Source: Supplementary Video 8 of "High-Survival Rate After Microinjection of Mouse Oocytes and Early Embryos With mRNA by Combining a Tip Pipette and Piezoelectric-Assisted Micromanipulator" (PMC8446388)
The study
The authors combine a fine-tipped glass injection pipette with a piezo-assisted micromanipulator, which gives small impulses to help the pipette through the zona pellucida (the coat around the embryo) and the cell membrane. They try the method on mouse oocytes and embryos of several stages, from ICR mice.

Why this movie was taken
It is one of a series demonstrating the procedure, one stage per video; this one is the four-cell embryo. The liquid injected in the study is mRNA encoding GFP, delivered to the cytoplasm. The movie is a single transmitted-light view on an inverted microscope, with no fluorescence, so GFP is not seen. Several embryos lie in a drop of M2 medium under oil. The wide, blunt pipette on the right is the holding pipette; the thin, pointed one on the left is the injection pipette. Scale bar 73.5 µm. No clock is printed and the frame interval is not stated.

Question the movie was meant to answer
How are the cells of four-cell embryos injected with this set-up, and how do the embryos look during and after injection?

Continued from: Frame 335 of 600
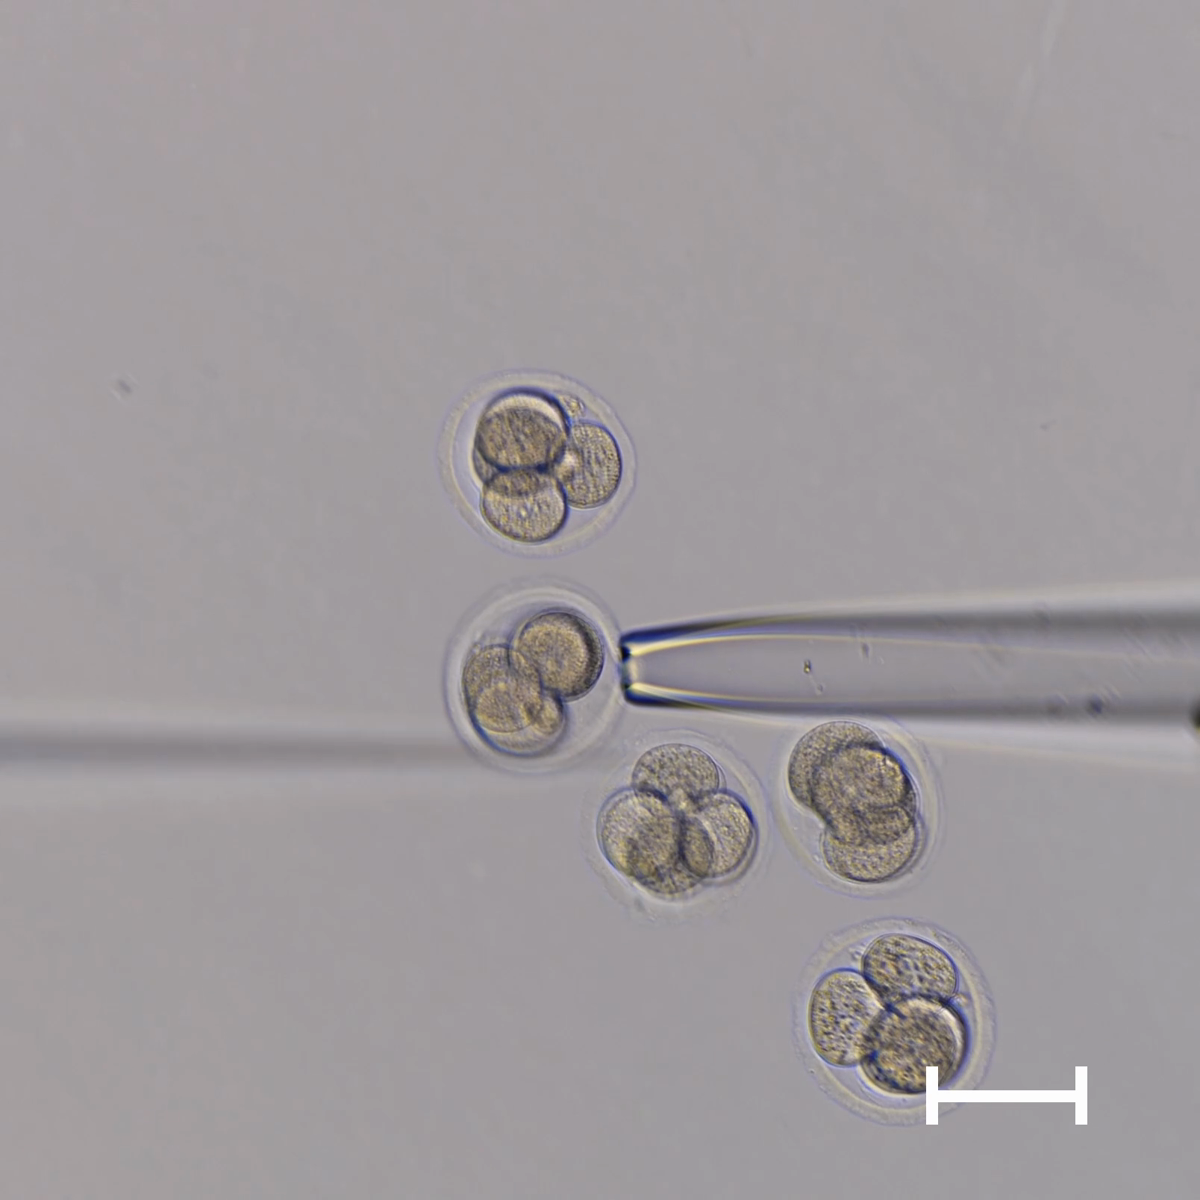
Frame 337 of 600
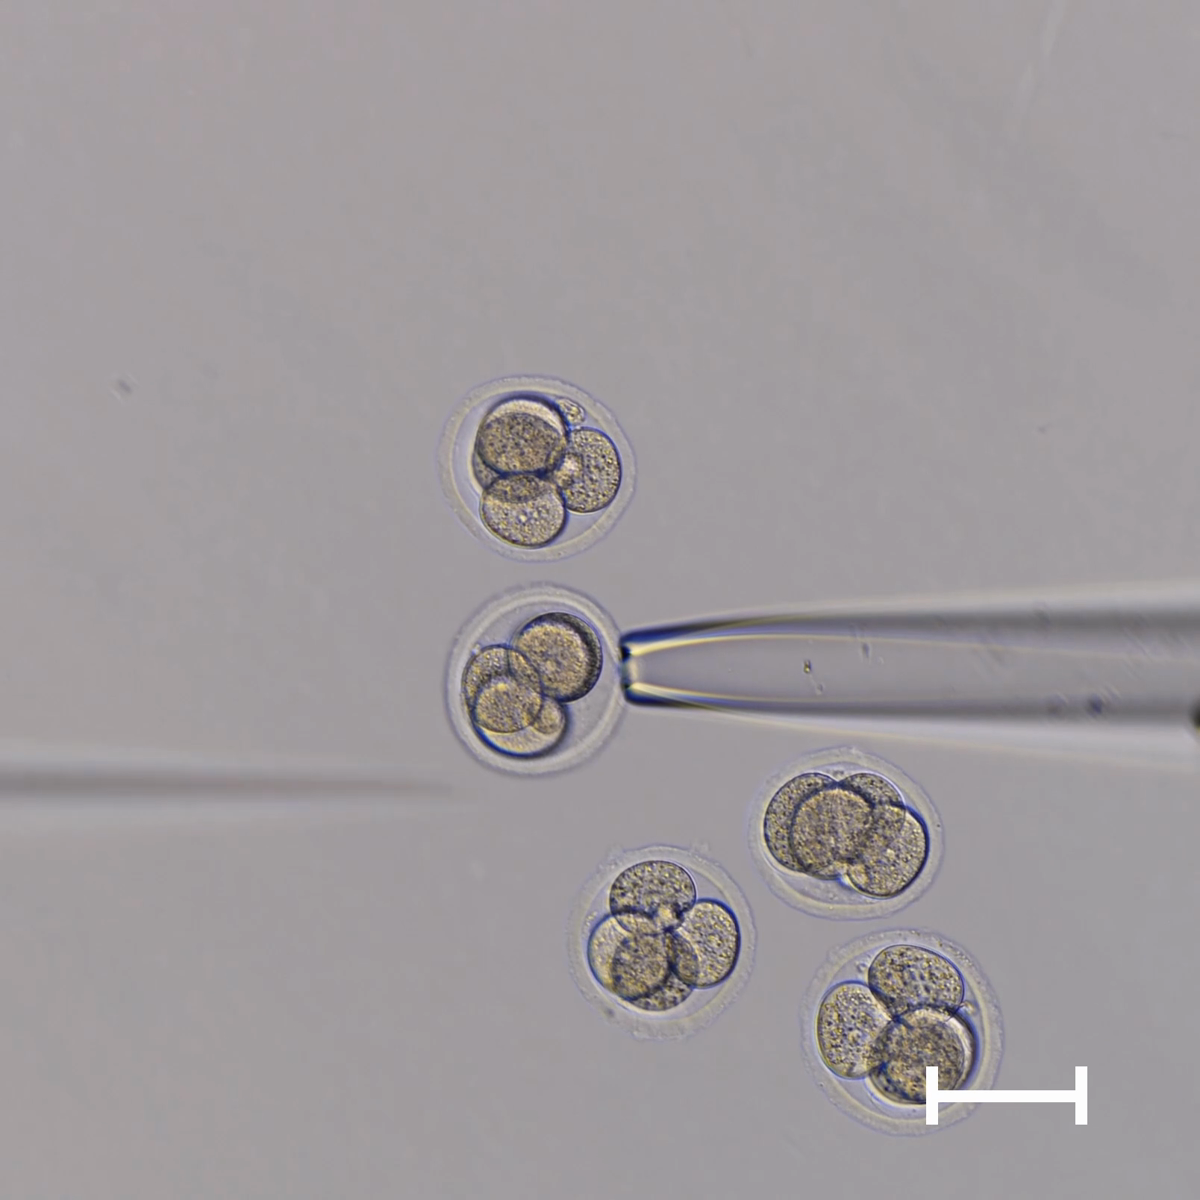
The fourth embryo remains at the holding pipette, uninjured and not yet entered, while the two most recently handled embryos are cleared from the space below it. Its blastomeres keep the same overlap and regain sharp, rounded outlines, so the softening I read as a possible start of rolling was only brief movement or a focus change. The injection pipette drops and then returns toward the lower left, where its tip stays outside the zona.

The third embryo moves down by more than one cell diameter, yet its four blastomeres keep almost the same arrangement. The second turns counterclockwise as it is displaced, its overlapping cells moving together. The pipette or the flow it creates probably pushes both, with the zona spreading the load before it reaches the weak cell contacts. Once still, the first three embryos show granular, separate cells with no collapse or leakage, so any membrane wounds have also withstood this second round of handling, though mRNA delivery remains unseen.

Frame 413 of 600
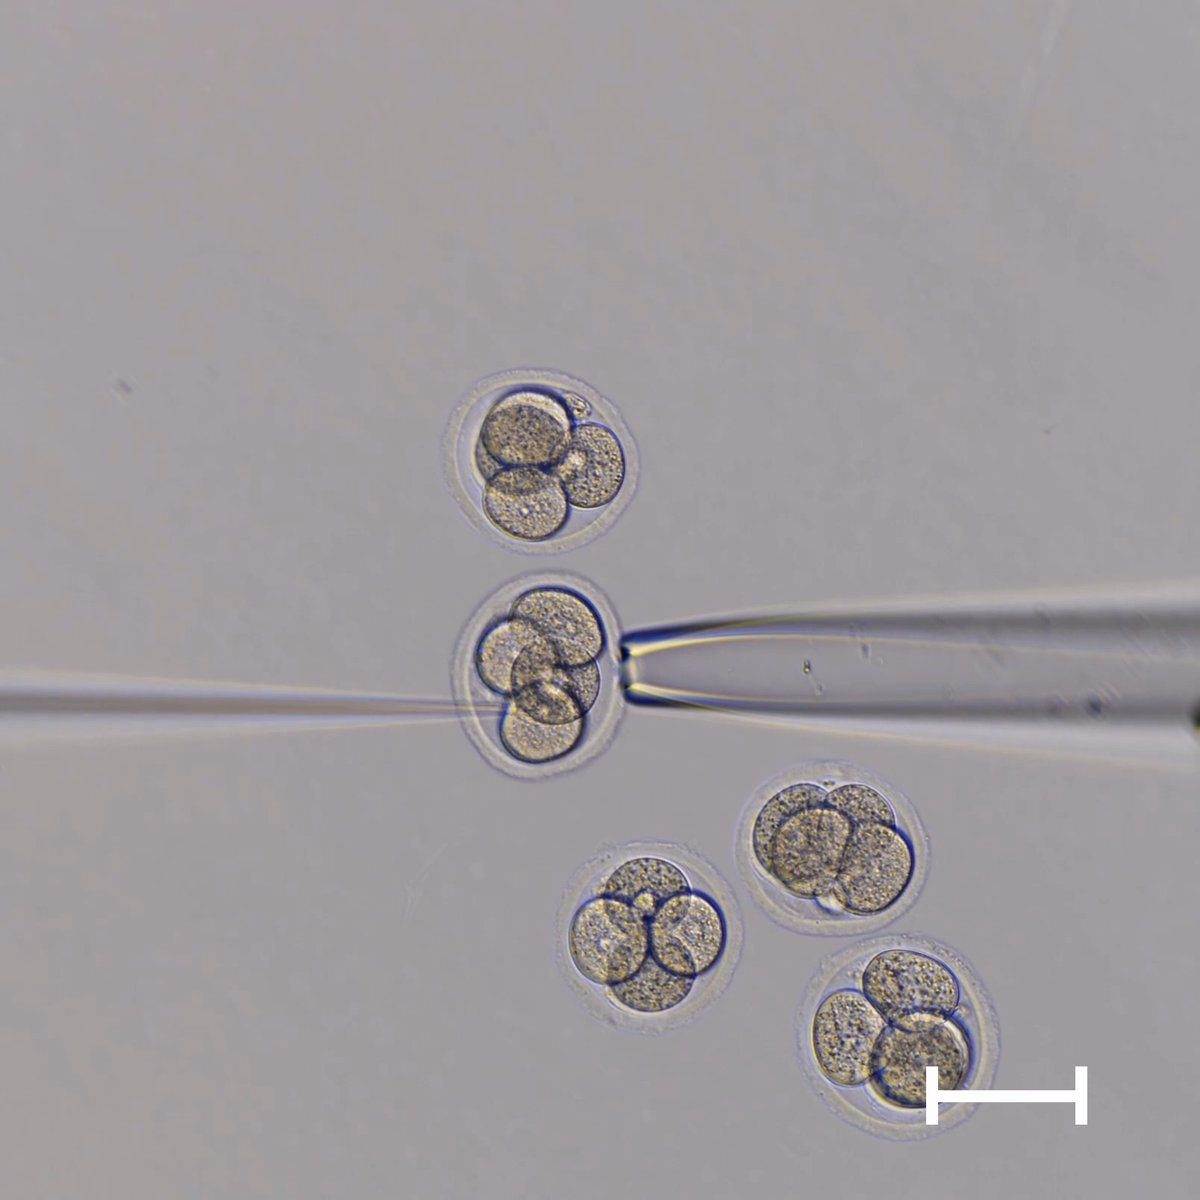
The fourth embryo has been rolled to present a lower blastomere, and the pipette has now crossed its zona to press on that cell. The roll came early and passed through several faces, one showing a large granular fragment: the overlapping group gave way to an upper, a left and a lower cell around a partly hidden fourth, with the contacts holding throughout. The coat looks more oval in this orientation, but it did so before the tip touched it, so this probably reflects its own shape rather than compression by the pipettes.

The tip first bent the coat inward by about 3 µm and nudged the whole embryo toward the holding pipette. The coat then sprang back as the tip came through, as an elastic layer should when it is finally cut. The lower blastomere has since been pushed in by about 7 µm on its upper left and is slightly narrower, so its soft cortex is yielding. The dent is still held and nothing has swollen, cleared or leaked, so the membrane has probably not yet given way.

The third embryo has turned slightly and now shows two blastomeres lying crosswise over the other two, supporting the tetrahedral arrangement inferred earlier. The three handled embryos still show no delayed lysis.

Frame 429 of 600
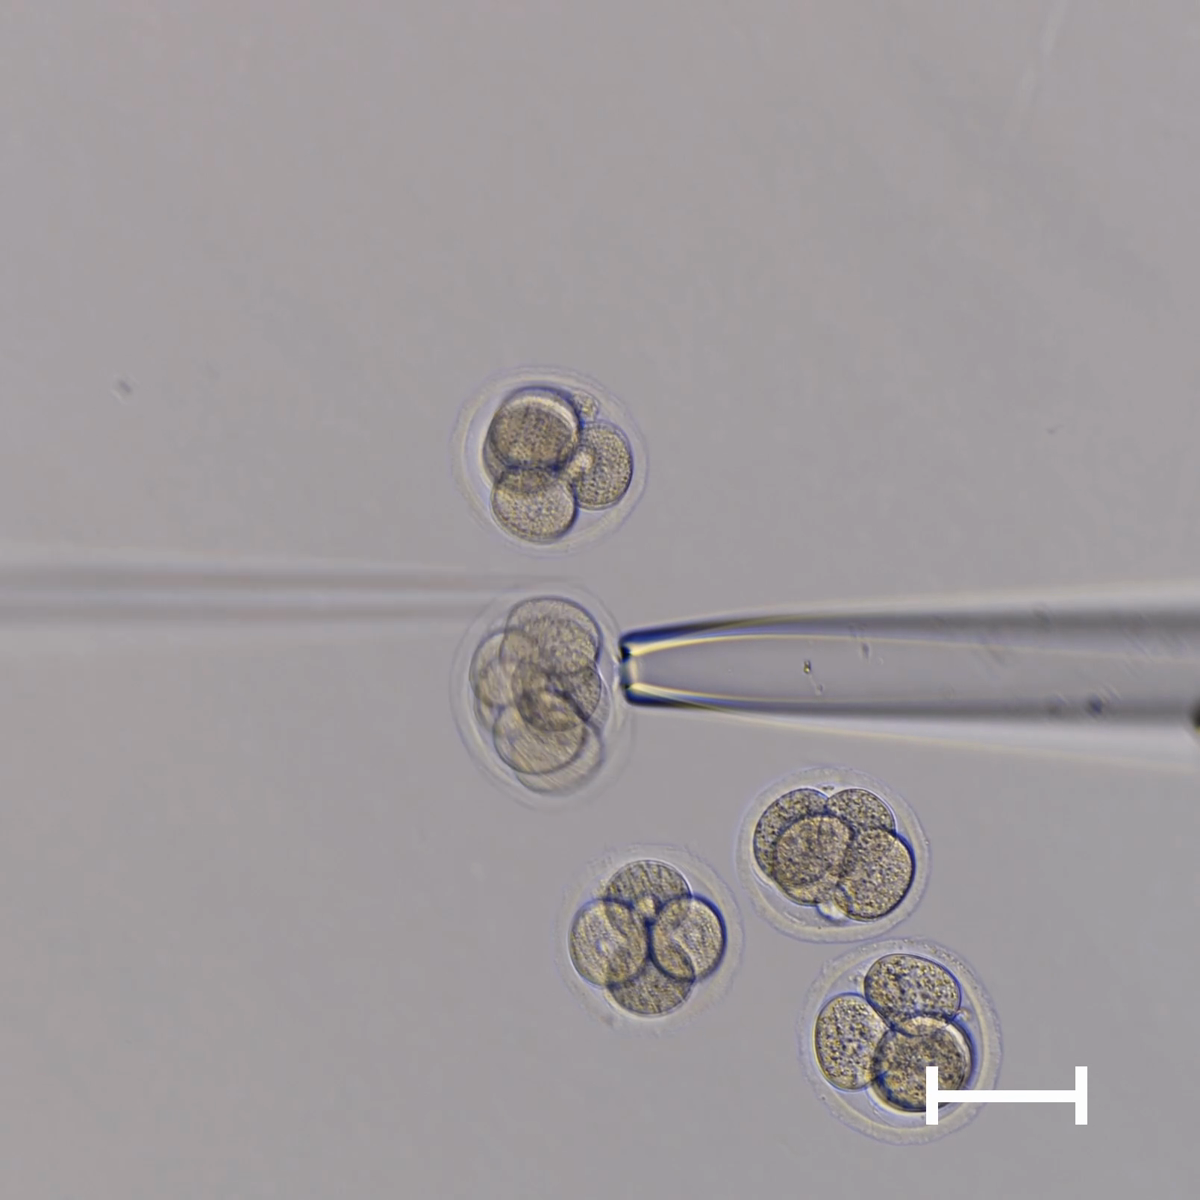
The lower blastomere of the fourth embryo is probably breached and injected early in this interval, and it survives the pipette's withdrawal without visible injury. While the shaft stays where it was, the dent fills out: the cell's edge slides about 4 µm back along the pipette, the outline becomes round and the granules rearrange inside this cell, with little change in its neighbours. A merely elastic cortex should stay dented while the tip still presses, so the membrane has probably given way and let a little fluid in. The cell ends no wider than before contact, so the volume was small, and mRNA itself cannot be seen.

The tip then leaves quickly, and neither the cell nor the coat is visibly drawn out after it. The blastomere is round, granular and sharp-edged, with no leakage, so the puncture has probably sealed.

The pipette next rises into the gap below the waiting embryo and probably pushes the fourth embryo down from its upper side, as it did with the third. The doubled outlines, including an apparent extra cell at the bottom, come from blending during movement, not from division or a ruptured cell. The three embryos handled earlier keep their rounded, separate blastomeres, with no delayed lysis.

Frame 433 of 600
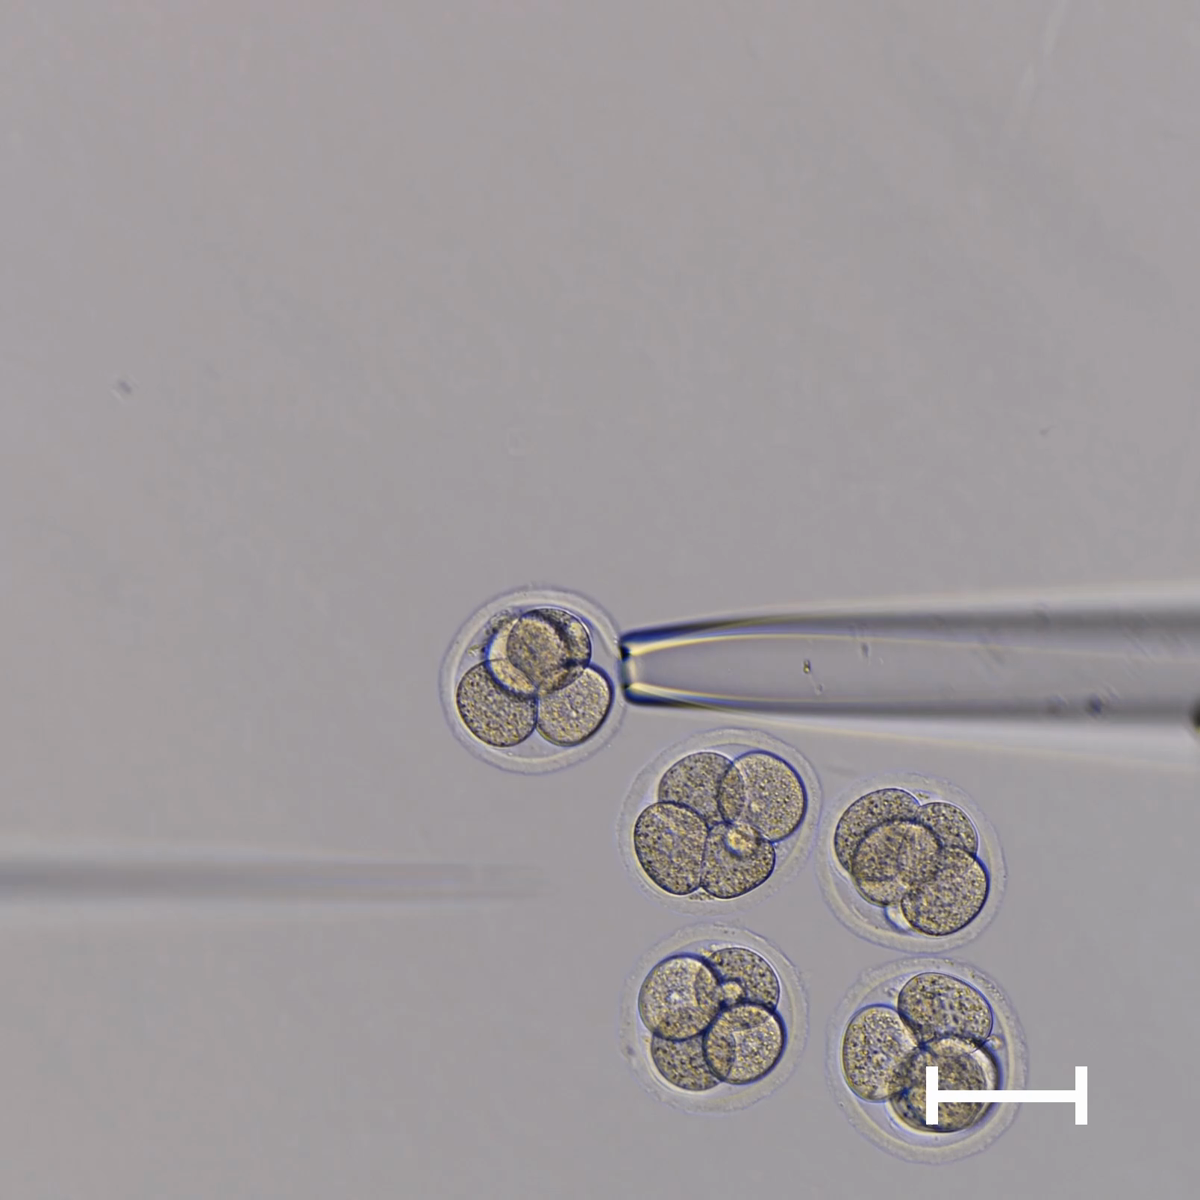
The fourth embryo survives its release with all four blastomeres distinct, and the last waiting embryo takes its place. The exchange is abrupt, then the embryos settle. Once still, the fourth embryo shows two upper and two lower granular cells, with a small body, probably a polar body, over the lower right one. This confirms that the apparent extra cell was motion blending. No blastomere has emptied or swollen, so any membrane wound has apparently stayed closed through release, though delivery remains unproven.

The fifth embryo rolled as it arrived, bringing its overlapping cells above a side-by-side lower pair. Its sharp, rounded blastomeres give a final uninjured baseline, with the injection pipette now well below it.

The third embryo turned clockwise with its crossed cell pairs intact, while the first two shifted without changing arrangement. The zona again transmits motion to the whole group without visibly disrupting the weak contacts, and none of the three shows delayed lysis.

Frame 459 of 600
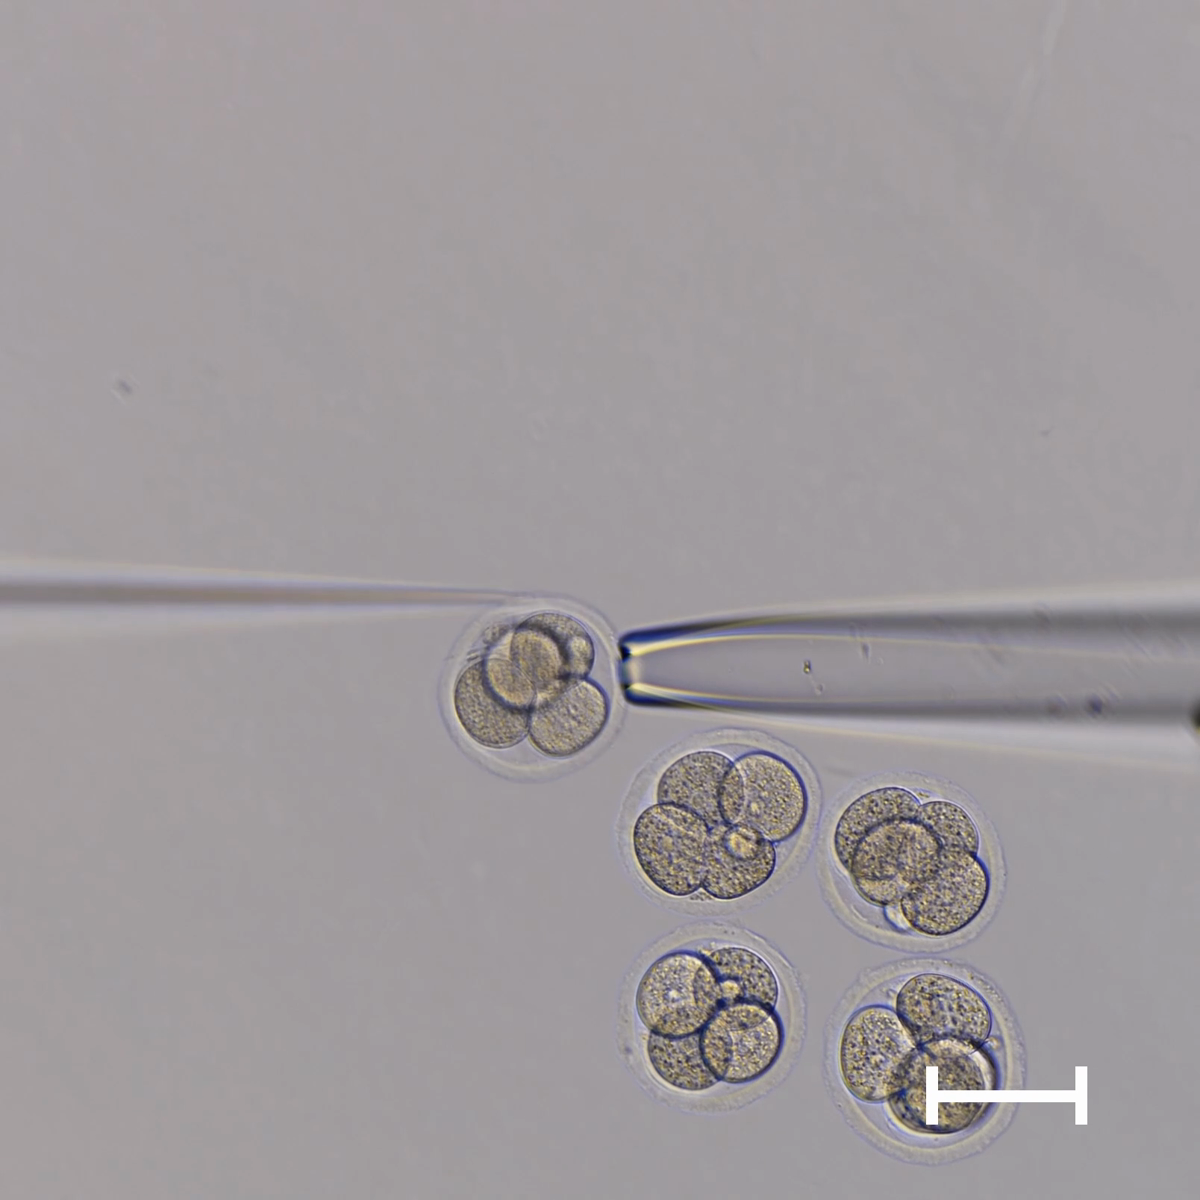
The fifth embryo is being nudged into position for injection, and its cells turn slightly as one group inside the zona. The first shift comes when the pipette reaches the coat's left side: the lower right blastomere ends a little lower, and a small rounded body, probably a polar body or fragment, appears more clearly beside the overlapping upper cells. The tip then backs away, rises and returns along the coat's upper edge, where contact probably applies a gentle rolling force. The turn is still too small to spread out the overlapping cells.

The zona stays round and the tip is not seen entering a blastomere, so the mild late softening of the cells' outlines probably reflects renewed movement or a change in focus, not injury or compaction. The four handled embryos lie almost still, with separate, granular blastomeres and no delayed lysis; this now extends the fourth embryo's short-term survival past its release.

